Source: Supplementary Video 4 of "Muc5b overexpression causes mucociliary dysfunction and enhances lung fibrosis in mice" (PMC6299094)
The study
The authors use mice with altered levels of Muc5b, a gel-forming airway mucin, to ask how its amount affects mucus transport and the lung's response to bleomycin injury. They also test a mucus-cleaving drug.

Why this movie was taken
It is the example recording from a Scgb1a1-Muc5b transgenic mouse, which makes extra Muc5b throughout the conducting airways under a mouse Scgb1a1 promoter fragment; a companion movie shows a wild-type mouse. The trachea was removed from an adult aged 8-12 weeks, opened to expose the luminal epithelial surface, and equilibrated for 30 min at 37 °C. No bleomycin or drug treatment is described for these explants. Imaging is micro-optical coherence tomography, scanned along the longitudinal direction. There is no dye or fluorescent marker; grey level is reflected light. Single panel. The methods state acquisition at 100 frames per second; playback speed is not given, and no clock or scale bar is visible in the frames supplied.

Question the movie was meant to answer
What do the surface liquid and mucus layers, ciliary beating and particle transport look like in a trachea from this genotype?

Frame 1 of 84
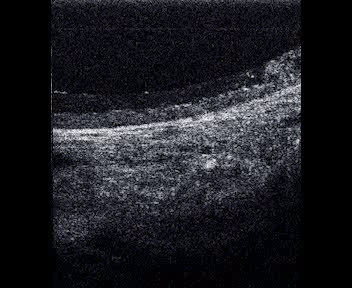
The mouse trachea is lined by ciliated cells interspersed with secretory club cells, and together they run mucociliary clearance. The cilia beat in a thin periciliary liquid and push the overlying mucus, with whatever it has trapped, toward the larynx. Muc5b polymers give that mucus its gel structure. In this mouse the Scgb1a1 promoter drives extra Muc5b, so the question is whether the cilia can still move the load. Too much mucin could make the gel more concentrated and viscous and compress the periciliary layer, although a normal load is needed for effective transport.

In this opened explant, reflected light separates the air-filled lumen from a weakly scattering surface liquid, whose upper boundary is a faint, broken line. Beneath it lies a grainier band, probably the epithelium, with its ciliated face uppermost; the bright stratum below is then probably the basement membrane region and lamina propria, over deeper wall tissue. A dense mucus layer could also look like that band. The liquid holds a few bright specks near its surface, possibly mucus flecks or shed cells, and a highly scattering mass sits on the rising wall at one side, either accumulated mucus or folded tissue. Beating and transport cannot be judged from one frame.

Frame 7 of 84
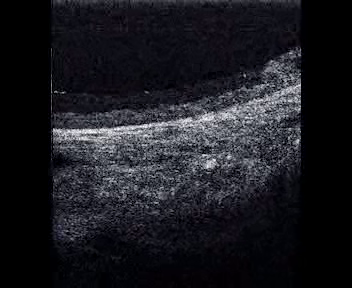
The surface liquid over this Muc5b-overexpressing epithelium is carrying cargo away from the mass. Two bright flecks are suspended beside the mass, and the leading one slides along the surface through all six frame steps, covering about twice its own width, while its follower goes the same way more slowly as it dims. The mass, the epithelium and a bright inclusion deep in the wall hold their positions, so the tissue is not simply shifting. Cilia dragging the liquid or mucus would probably do this, although passive flow in the opened explant could too, and whether the direction is toward the larynx cannot be told.

The reflectors at the liquid's upper boundary do not move, so they are probably fixed glints from the air-liquid interface rather than floating mucus. The epithelium's luminal edge flickers faster than the band beneath it, as beating cilia would make it do, but speckle and compression contribute and no beat frequency can be read.

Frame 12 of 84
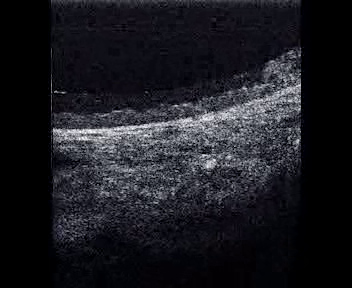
The surface liquid keeps carrying its cargo away from the mass, now more faintly. The leading fleck dims as it goes but advances by about another of its own widths, while the deep wall inclusion and the mass's face stay fixed. A path that continues through the dimming fits a mucus fleck drifting partly out of the thin imaging plane better than speckle flashing at random.

Short, bright reflectors become distinct along the epithelium's luminal edge, where cilia would meet the liquid. One below the flecks brightens and then starts to dim without travelling. Ciliary tips catching the light could probably do this, as could mucus held on the surface. No full bright-dim cycle repeats, so I would not give a beat frequency; if every acquired frame is kept, this interval is only about 50 ms, no more than one beat at the roughly 9-20 Hz reported for mouse trachea (PMC2654158, PMC12566158).

One reflector at the liquid's upper boundary fades in place, while the other persists.

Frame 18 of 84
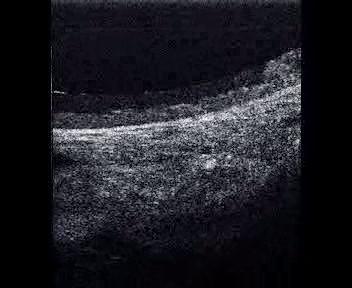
The cargo beside the mass now sits further along the surface, where its travel slows. The leading fleck grows faint, and from about half way through a compact fleck stands about two widths further from the mass and then hardly moves. It could be the same mucus speeding briefly and stalling, or another piece that has come into the imaging plane; the earlier drift points the same way, but the link between them is not certain.

A short stretch of the epithelium's luminal edge downslope of the mass starts bright, dims, then brightens again in almost the same place, while the stratum beneath and the deep wall inclusion hold still. Cilia bending into and out of a strongly reflecting posture, or lifting a thin film of mucus at their tips, could do this. If every acquired frame is kept, this return takes about 50-60 ms, within reach of a mouse ciliary beat, but one cycle is not a frequency, and speckle and compression could contribute.

The liquid keeps its depth, its brightest boundary reflector stays put, and the mass itself does not advance.

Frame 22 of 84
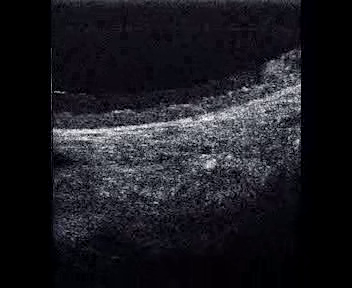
The cargo downslope of the mass is nearly stationary over this interval. The compact fleck keeps its place, shifting by no more than a fraction of its width, so the liquid here is moving it much more slowly than it moved the first fleck beside the mass.

The same stretch of luminal edge further downslope goes through another bright-dim-bright change at one spot, which fits anchored cilia or mucus held on them. It is bright at the start, breaks up and dims, then returns as a sharp streak, while the stratum beneath and the wall inclusion stay fixed. A neighbouring stretch further from the mass also brightens by the end. If every acquired frame is kept, this return took about 40 ms, faster than the roughly 20 Hz reported for wild-type mouse trachea (PMC12566158), and the one before took 50-60 ms. The unequal returns do not establish a beat, and speckle could produce them.

One weak reflector at the liquid's upper boundary fades in place, the brightest one persists, and neither the mass nor the liquid depth visibly changes.

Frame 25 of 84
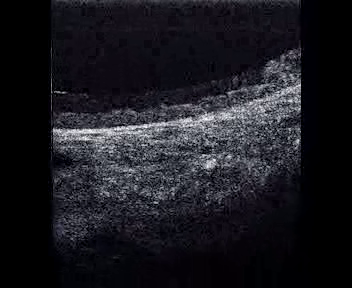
Different patches of the ciliated surface change independently of one another. Groups of cilia at different points in their stroke would look like this, but no wave can be followed along the edge, and speckle would also be unsynchronised. The streak downslope of the mass breaks up and then partly re-forms, while the patch further away fades and stays dim. Closer to the mass, a bright point on the edge disappears and a thin, nearly continuous line replaces it, perhaps cilia tips or a mucus film seen at a favourable angle. The tissue beneath and the wall inclusion hold still. The streak's return takes only about 30 ms if every acquired frame is kept, too quick for a full beat at typical mouse rates, so speckle probably contributes.

The cargo above is paused: the compact fleck stays where it was, although its texture looks fuller. The mass, liquid depth and brightest boundary reflector are unchanged.

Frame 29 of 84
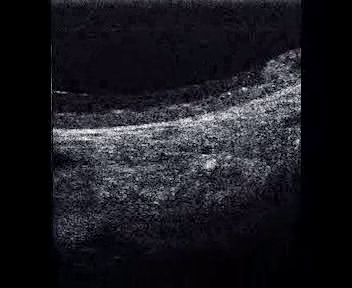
A second piece of cargo appears in the liquid beside the mass while the first stays parked further along. In the last two frame steps a small fleck becomes distinct, about as far from the mass as the leading fleck was at the start, and begins to shift away from the mass by a fraction of its width. The older fleck has not moved. New material is probably entering the imaging plane here, or coming off the mass, and joining the same route.

Below, the thin line along the luminal edge breaks up and two compact bright points replace it, both lit at the end. One lies where the line had ended, softening and then sharpening there; the other appears late and holds its position. Bright cilia tips, or mucus bound to them, would probably do this. The patch furthest from the mass brightens again at its old site, while the streak between persists in altered form.

A weak reflector on the liquid's upper boundary returns beside the persistent one, favouring a fixed interface glint over drifting mucus. Liquid depth, the mass and underlying tissue are unchanged.

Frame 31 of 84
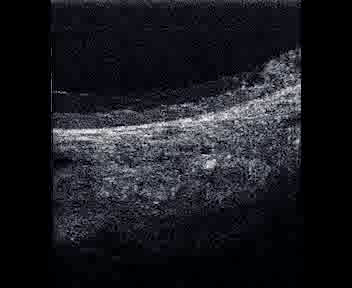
The newer fleck beside the mass continues its outward drift, by only about a third of its width in two frame steps, while the older one stays where it was. Neither step alone would show transport, but the position follows on from the previous frames and survives a compression refresh of the whole picture, which random speckle would not do.

The ciliated surface changes faster than the wall beneath it, as beating cilia would make it do. In the first frame step (about 10 ms if none were dropped), the two bright points near the mass lose their compact form: one fades almost completely, while the other spreads into a short streak with a new speck beside it. The streak further downslope contracts to a bright point, and the most distant patch dims. Cilia tips or attached mucus changing angle during a stroke would probably do this, although speckle from moving surface liquid would too.

In the second step, the refresh alters even deep tissue, so I would not read the thin arched line now at the distant patch as ciliary motion. The mass, liquid depth and main boundary reflector stay put.

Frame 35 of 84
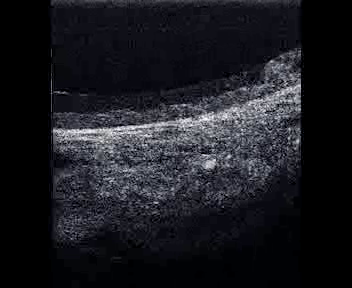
Both pieces of cargo are now moving away from the mass together. The fleck nearer the mass advances by most of its own width, and the older one, which had been parked, moves off by about a width. The mass's face and the epithelium keep their places. Two flecks sharing one direction point to a current in the upper surface liquid or a moving mucus film, probably driven by the cilia, rather than to separate chance displacements.

The ciliated surface beneath flickers in place. The streak downslope of the mass sharpens, dims, returns as a compact point at nearly the same site, then draws out into a thin broken line. That return takes about 20 ms if no frames were dropped, too quick for a full beat at usual mouse rates, so it looks like speckle, perhaps modulated by ciliary motion, and gives no frequency.

The surface liquid's upper limit shows faintly along the slope up to the mass, which suggests a continuous layer with the flecks inside it, although compression may shape that faint edge. The main boundary reflector does not move.

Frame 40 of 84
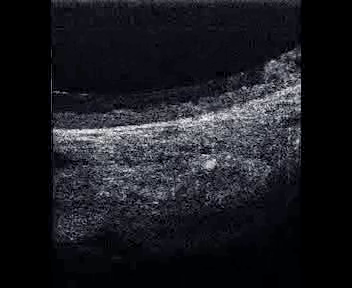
Cargo continues along the surface while the mass it leaves behind stays put. The fleck nearer the mass moves on by about its own width; the outer one barely shifts, so transport is slower further from the mass.

The mass keeps its outline, with a bright lobe at its downslope crest and a dimmer region behind it. Its fine grain, however, is replaced almost completely from frame to frame, much faster than the grain of the epithelium beneath it. Scatterers inside the mass are therefore probably being shaken without being carried off, as in mucus or a clump of cells held on the surface and jostled by cilia. The bright stratum does not rise into it, which makes a fold of the whole mucosa less likely, but a ciliated tissue tuft remains possible.

Along the luminal edge, the bright point near the mass fades and returns at the same site, the streak downslope breaks into points, briefly re-forms and ends grainy, and the distant patch finishes as a short streak. This anchored flicker fits ciliary activity without giving a frequency. Liquid depth and the main boundary reflector are unchanged.

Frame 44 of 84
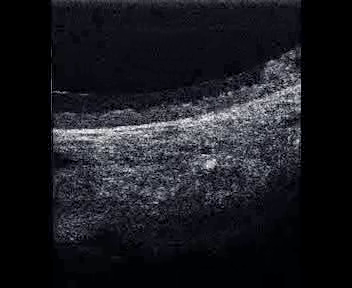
The two flecks are still creeping away from the mass as they fade. The inner one gains a little more than half its width, dimming, and the outer one less than that. Fading along a continuing path fits mucus passing out of the thin imaging plane.

On the ciliated surface beneath, the bright point on the edge near the mass disappears after one frame step, and another lights up a short way downslope, then stays at that site to the end. A single jump followed by a halt looks different from the flecks' gradual drift, so it is more like separate cilia tips or bound mucus catching the light than one particle travelling.

The distant patch breaks into short lines, nearly fades, then ends as the domed line seen earlier. Its return at the same site makes a real surface likely, probably tips of a ciliary tuft or a mucus film draped over them.

The mass keeps its lobe and stationary face; liquid depth and main boundary reflector hold steady.

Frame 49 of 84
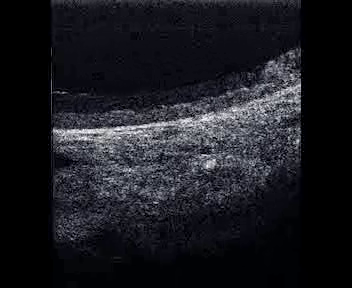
The two flecks that had been drifting away from the mass are lost from view, and another lights up behind them. The inner one fades out about half way through and the outer one shortly after, each near the end of its outward path; by the last frame a new small fleck stands beside the mass at almost the same starting place as the one before. Cargo therefore seems to enter this route repeatedly, either released from the mass or crossing into the imaging plane there.

On the luminal edge, the downslope bright point holds its site for about three frame steps and then vanishes. Before it goes, the site nearer the mass lights up as well, and the two shine together, which shows that they are separate structures rather than one particle moving between them. Ciliary tufts, or mucus bound to them, are probable. The streak further downslope fades, gathers into a point, draws out into a thin line and breaks into grain within about 50 ms if no frames were dropped; one stroke could do this, but so could speckle.

The liquid's faint upper limit shows again along the slope. Liquid depth, the main boundary reflector and the mass's face have not shifted.

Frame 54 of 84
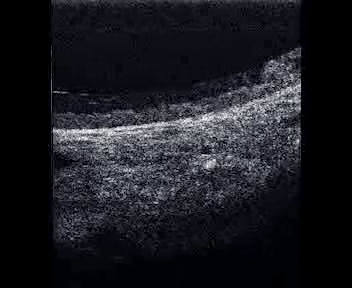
The new fleck beside the mass takes the same route as its predecessor, sliding away by about its own width over five frame steps while the mass and epithelium stay in place. This repeat makes a steady outward flow in the surface liquid more convincing than a single drifting particle would.

Far from the mass, a short bright fleck lights up within the liquid below the main boundary reflector about three frame steps in and holds its site to the end. It could be mucus that entered the imaging plane or turned to face the beam; about 20 ms (if no frames were dropped) is too short to tell whether it drifts, so flow beyond the region near the mass is not shown.

On the edge near the mass, the short streak dims and returns as a compact point at its old site, then a spot a little downslope brightens. Separate tufts or bound mucus catching the light would do this. The downslope streak sharpens, then ends grainy.

The mass shows a brighter rim over a dimmer core, and its face does not advance. Liquid depth and deep tissue are unchanged.

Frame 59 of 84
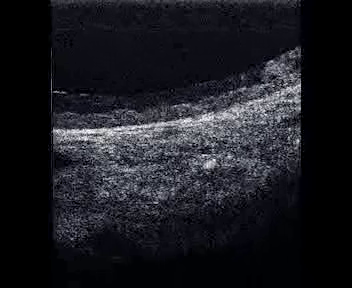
The fleck beside the mass goes on being carried outward, by about another of its own widths, and brightens as it goes. In the last frame or two, another faint fleck appears further from the mass, near where the earlier outer one was lost. It may be old cargo returning to view or new cargo; the gap does not settle it.

Transport is not seen everywhere: the fleck in the liquid far from the mass keeps its site and is no longer distinct by the end, with no matching reflector further along, so it probably left the thin imaging plane, turned away from the beam or was speckle. The interface reflectors above it stay put.

Along the luminal edge, the spot nearest the mass fades after about two frame steps, returns at the same site as a short streak, then thins into a broken line. The downslope streak ends as a compact arch, and the distant patch regains its domed line and holds it for about three frames. These recurrences at fixed sites support anchored structures, probably ciliary tufts or mucus draped over them, but give no beat frequency. The mass's face and liquid depth are unchanged.

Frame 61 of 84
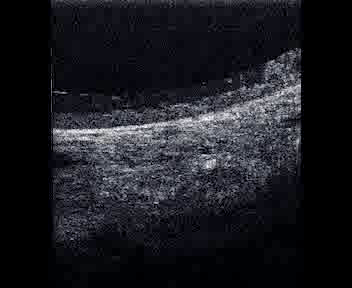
The surface liquid holds two pieces of cargo on the slope below the mass, and the outer one becomes much brighter. The inner fleck moves a fraction of its width further out; the outer one scarcely shifts, and because a compression refresh falls in the second step its brightening is not good evidence of more material. Both lie on the outward route already followed.

The ciliated surface again changes within a single frame step (about 10 ms if none were dropped) while the wall beneath barely alters. In that first step the broken line on the luminal edge near the mass sharpens into a row of bright points, with both sites near the mass lit together, and the downslope arch flattens into a streak. Cilia tips or a thin mucus film tilting toward the beam would probably do this, though speckle could too. In the second step both turn grainy, but the refresh alters deep tissue as well, so I would not read that as ciliary motion.

A small reflector far from the mass lights up near the liquid's upper limit before the refresh and holds its site after it. It could be suspended mucus or an interface glint. The mass's face, main boundary reflector and liquid depth are unchanged.

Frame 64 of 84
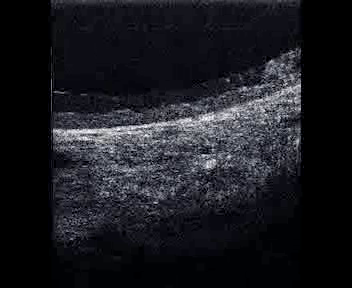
Two flecks on the slope below the mass continue outward: the outer, bright one moves by roughly half its width in three frame steps and the inner one by less. The move is small, but it keeps the direction of the earlier cargo while the mass and wall stay still.

A third fleck, further downslope, behaves differently. It stays put for two frame steps and is lost in the third, which fits mucus turning or leaving the thin imaging plane, or speckle, and gives no sign of flow that far along. The reflector that lit up far from the mass also dims in place.

Below the flecks, a bright point on the epithelium's luminal edge holds briefly and fades, while one slightly nearer the mass persists. Further downslope, the grainy streak draws together again, and the distant patch regains its domed line. These returns favour anchored tufts or draped mucus, but they give no beat frequency. The mass's face, main boundary reflector and liquid depth are unchanged.

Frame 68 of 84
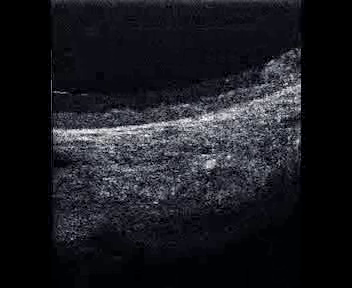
Transport slows on the outer part of the route. The bright outer fleck gains only about a third of its width and dims, and the inner one fades while hardly moving. Loss of brightness near the end of a slow path fits mucus leaving the imaging plane, or a piece being slowed by the gel around it; the frames do not separate these.

On the ciliated surface near the mass, the luminal-edge spot nearest the mass lasts about one frame step and then dims into grain. A rounded point then lights up downslope and keeps its position to the end. The two sites have also been lit together, so their changes look independent rather than a signal passed between them. Separate ciliary tufts or bound mucus are probable, although speckle could produce the same pattern.

The fleck far from the mass is lost in place. The mass's face, main interface reflector and liquid depth hold steady. Cilia and load are evidently coupled well enough here for cargo to move, if cilia are what drives it, but about 40 ms cannot give a clearance rate.

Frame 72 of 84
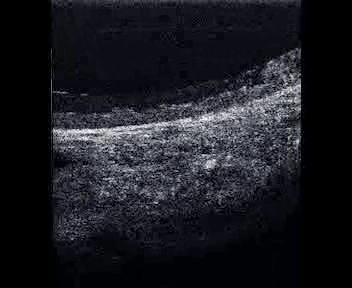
Fresh cargo lights up beside the mass just as the outer fleck is disappearing. The outer one has gained a small fraction of its width and is faint by the end, while a brighter fleck becomes distinct close to the mass in the last two frame steps, near where the earlier ones started. This third appearance at the same place suggests a standing route: material leaves the mass, or flow crosses the imaging plane here.

On the ciliated surface near the mass, the rounded downslope point is gone after one frame step, replaced by a thin, nearly continuous line along the luminal edge. A brighter spot then forms on that line nearer the mass and keeps its site as the line breaks into points. A line appearing all at once suggests tips of neighbouring cilia, or a mucus film across them, tilting toward the beam together, though speckle remains possible. The downslope streak shrinks to short marks and ends as a longer line, while the distant patch sharpens into its arch and then turns grainy.

Faint material reappears at the liquid's upper limit along the slope. The mass's face, main boundary reflector and liquid depth do not shift.

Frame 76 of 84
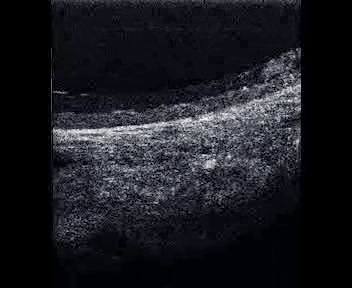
The new cargo begins its outward trip. The bright fleck beside the mass, at times drawn out into a thin streak, shifts away from the mass by roughly half its width over four frame steps, while the mass's face and the wall stay where they were.

The epithelium below keeps its bright points at fixed sites. The edge spot closest to the mass breaks up in the first step, a compact point lights up a little downslope in the second and dims in the third, and by the end the original site is sharp again. The flecks above move one way and do not come back, so these points are probably anchored ciliary tufts, or mucus tethered to them. If no frames were dropped, this return takes about 40 ms, equivalent to 25 Hz and above the usual mouse range, so speckle may contribute and I would still give no beat frequency.

The downslope streak fades to grain and only partly returns, while the distant patch regains its domed line. Liquid depth and the main boundary reflector hold steady.

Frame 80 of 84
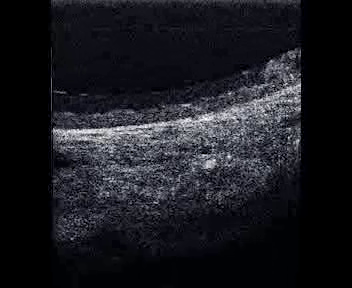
The fleck beside the mass is now clearly under way, moving outward by most of its own width in four frame steps (about 40 ms if none were dropped). It continues the drift it had already begun and follows the same route as the earlier cargo, so changing speckle is a poor explanation. A current in the upper surface liquid, probably driven by the cilia, is more likely. The mass it leaves does not move.

Below it, the edge spot closest to the mass softens and is lost by the second step, while a point downslope lights up and holds its site, dimming slightly at the end. Both keep to sites used before, which again suggests separate ciliary tufts or tethered mucus. The downslope streak sharpens into a short bright bar just as the distant patch's domed line turns to grain, so these patches change independently. The main boundary reflector and liquid depth are unchanged.

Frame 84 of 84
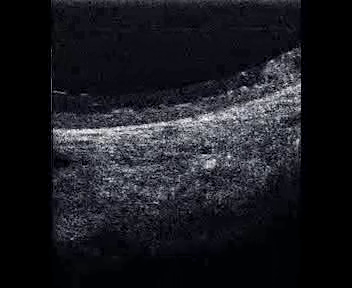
The surface liquid is still carrying cargo away from the mass as the recording ends. The fleck brightens and gains roughly another half of its own width, for a total of about two widths since it lit up, while the mass's face, main boundary reflector and liquid depth are unchanged.

The two edge sites near the mass are bright together again, as they were in several earlier frames. The downslope point softens first, the site nearer the mass brightens by the second frame step and holds, and the downslope site then returns beside it. They are separate anchored structures, probably ciliary tufts or tethered mucus, with speckle contributing.

Across the movie, about 0.8 s if no frames were dropped, the surface flickers over a stable wall, consistent with active cilia, and successive flecks near the mass are carried one way along the slope, faster close to the mass than further out. Elsewhere no cargo can be followed. Muc5b overexpression has therefore not stopped transport in this region, but without a scale bar this movie gives no speed, and one site cannot show whether clearance is slower than normal.

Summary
The trachea clears itself when ciliated cells beat within a thin periciliary liquid and drive the overlying Muc5b-containing gel toward the larynx. This mouse's airway secretory cells make extra Muc5b, which could thicken that gel and load the cilia.

Over 84 frames (about 0.8 s if all were kept at 100 frames per second), the explant kept a continuous, weakly scattering surface liquid, about as deep as the probable epithelial band beneath it, over a stable wall. Next to a bright, stationary mass, small flecks in the upper liquid were carried one way, away from the mass. One moved off at the start, and others lit up beside the mass near frames 28, 49 and 71 and took the same route. The epithelium and wall showed no shift. The luminal edge flickered at fixed sites throughout; two sites near the mass brightened independently and were sometimes lit together (frames 29, 46, 60 and 84). Anchored ciliary tufts or tethered mucus probably did this, with speckle contributing.

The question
The movie answers partly. It shows a distinct surface liquid with a persistent upper boundary, but does not resolve separate mucus and periciliary layers. Particle transport is seen near the mass: the clearest fleck, frames 49-67, covers about 4% of the scanned length in about 0.18 s, and the one in frames 71-84 moves about two of its own widths. There is no scale bar, so this cannot be compared with speeds reported for excised mouse trachea (about 39 µm/s before stimulation, PMC2654158). Elsewhere in the liquid, flecks are too faint or brief to follow. Ciliary activity is likely, because the edge loses its pattern within about one frame while the epithelium and wall keep theirs longer, but no beat frequency stands out. The companion wild-type trachea has a similarly flickering edge, so the flicker does not distinguish the genotypes, and one recording of each cannot show whether extra Muc5b slows clearance.

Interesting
First, flecks repeatedly become visible at nearly the same place beside the mass, then slow to less than half their initial pace further out. Mucus may be shed from the mass into a cilia-driven current, or the flow may cross the imaging plane there; passive drainage is another possibility. Confidence is high for the one-way motion, moderate for the slowing, low for the source. Tracer particles imaged in several adjacent planes, before and after arresting cilia, would separate these.

Second, the mass keeps its outline all through, yet its fine grain is renewed nearly every frame, like the liquid and luminal edge and unlike the epithelium beneath it. The bright stratum does not rise into it. Mucus or a cell clump held on the surface and shaken by cilia fits best; a ciliated tissue tuft remains possible. Confidence is moderate. Muc5b and epithelial staining at the registered site, or gentle washing, would test this.

Third, the companion wild-type movie for this transgene shows the grainy band, of similar depth, facing the lumen with no resolved liquid above it. This supports reading the band as epithelium rather than a dense mucus layer. The extra liquid here need not come from Muc5b, since the wild-type movie of the other transgenic line also has a liquid layer, and explants can differ in hydration. Confidence is low for any genotype effect. Depth and solids measurements in many animals, with Muc5b staining, would test it.

